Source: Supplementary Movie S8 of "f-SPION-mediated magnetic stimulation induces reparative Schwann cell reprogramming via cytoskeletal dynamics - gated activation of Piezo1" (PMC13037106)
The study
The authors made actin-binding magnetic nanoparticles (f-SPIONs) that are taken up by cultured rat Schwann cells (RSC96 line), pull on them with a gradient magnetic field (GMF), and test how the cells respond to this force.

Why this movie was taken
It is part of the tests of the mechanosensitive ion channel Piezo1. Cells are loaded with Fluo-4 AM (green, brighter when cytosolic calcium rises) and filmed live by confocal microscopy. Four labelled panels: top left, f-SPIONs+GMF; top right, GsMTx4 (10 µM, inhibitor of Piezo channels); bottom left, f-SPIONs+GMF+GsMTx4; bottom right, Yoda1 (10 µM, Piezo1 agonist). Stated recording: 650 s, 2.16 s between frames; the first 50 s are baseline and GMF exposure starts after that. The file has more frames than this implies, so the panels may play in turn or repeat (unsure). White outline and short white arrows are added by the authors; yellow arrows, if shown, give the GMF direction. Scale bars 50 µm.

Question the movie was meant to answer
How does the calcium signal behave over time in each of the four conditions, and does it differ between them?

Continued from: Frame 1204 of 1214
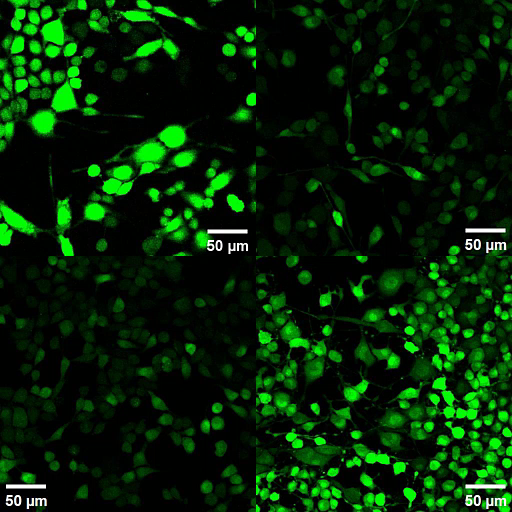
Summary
Piezo1 is thought to convert membrane tension into calcium entry, which pumps and the ER oppose. The cultures play in turn, about 300 frames each; times assume 2.16 s per frame. In f-SPIONs+GMF, Schwann cells begin a slow, staggered rise within about ten frames of the field mark (drawn by frame 10); the typical measurable cell gains about 17% by frame 87 and a third by about frame 150, then slips to 20%. The likely chain is particle, actin, membrane and channel, but no movement toward the magnet shows the force itself. With GsMTx4 alone (frames 301–600), typical cells fade by about 30%, probably through bleaching or dye loss, while an arrowed cell and one against it gain about 30%. Particle-loaded cells with GsMTx4 (601–900) fade faster and deeper, by about 43%, starting before the field mark at about 50 s. Yoda1 cells (901–1200) start bright; nearly half of the measurable ones gain over 20% at some time, out of step and often transiently, while the typical cell ends slightly below its start. The closing frames are probably held stills.

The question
The conditions differ, but the movie answers only partly. f-SPIONs+GMF gives a staggered, largely sustained rise with partial decline (compare frames 1, 163 and 298). GsMTx4 alone shows no culture-wide rise (301, 454, 598), nor does f-SPIONs+GMF+GsMTx4 (622, 778, 898), apart from isolated cells. Yoda1 gives asynchronous rises, some repeated, in a subset (925, 1000, 1078, 1198). This supports a GsMTx4-sensitive route, plausibly Piezo1. It does not prove Piezo1, because GsMTx4 blocks related channels and no knockdown is shown. In the study's Movie S6, untreated and field-only cells fade by about 15–20%, whereas particle-only cells rise by about 14% and then fall below their start, so particles alone are not wholly silent. The first culture's rise starts before the stated 50 s, so its link to field onset is insecure. Saturation in f-SPIONs+GMF and Yoda1, differing baselines, activity in the Yoda1 culture before its likely addition time and single fields prevent ranking of response size.

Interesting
Some dim round cells stay dim under the pull beside strong responders (frames 163, 298). Particle load, actin coupling or Piezo1 level may set responsiveness. The difference is clear, its cause a guess. Imaging particles and tagged Piezo1 in the same cells, then adding ionophore to confirm dye competence, would test it.

Pulled cells mostly make one long rise, none peaking twice, whereas several Yoda1 cells peak two or three times at intervals of roughly 100–300 s (925–1198). A steady pull may keep entry going, while chemical opening lets entry, ER release and refilling cycle. I am confident of the contrast in unsaturated cells, not of its cause, since some Yoda1 cells were active from the start. Removing external calcium, emptying the ER or switching the field off mid-rise would separate these.

The vertical thin process in the pulled culture halves, recovers and dims again while many somata stay bright (10–298). Bleaching alone cannot give a recovery; local calcium change or focal drift could. Confidence is low. A ratiometric or membrane-targeted calcium sensor with a volume marker, imaged as z-stacks, would tell.

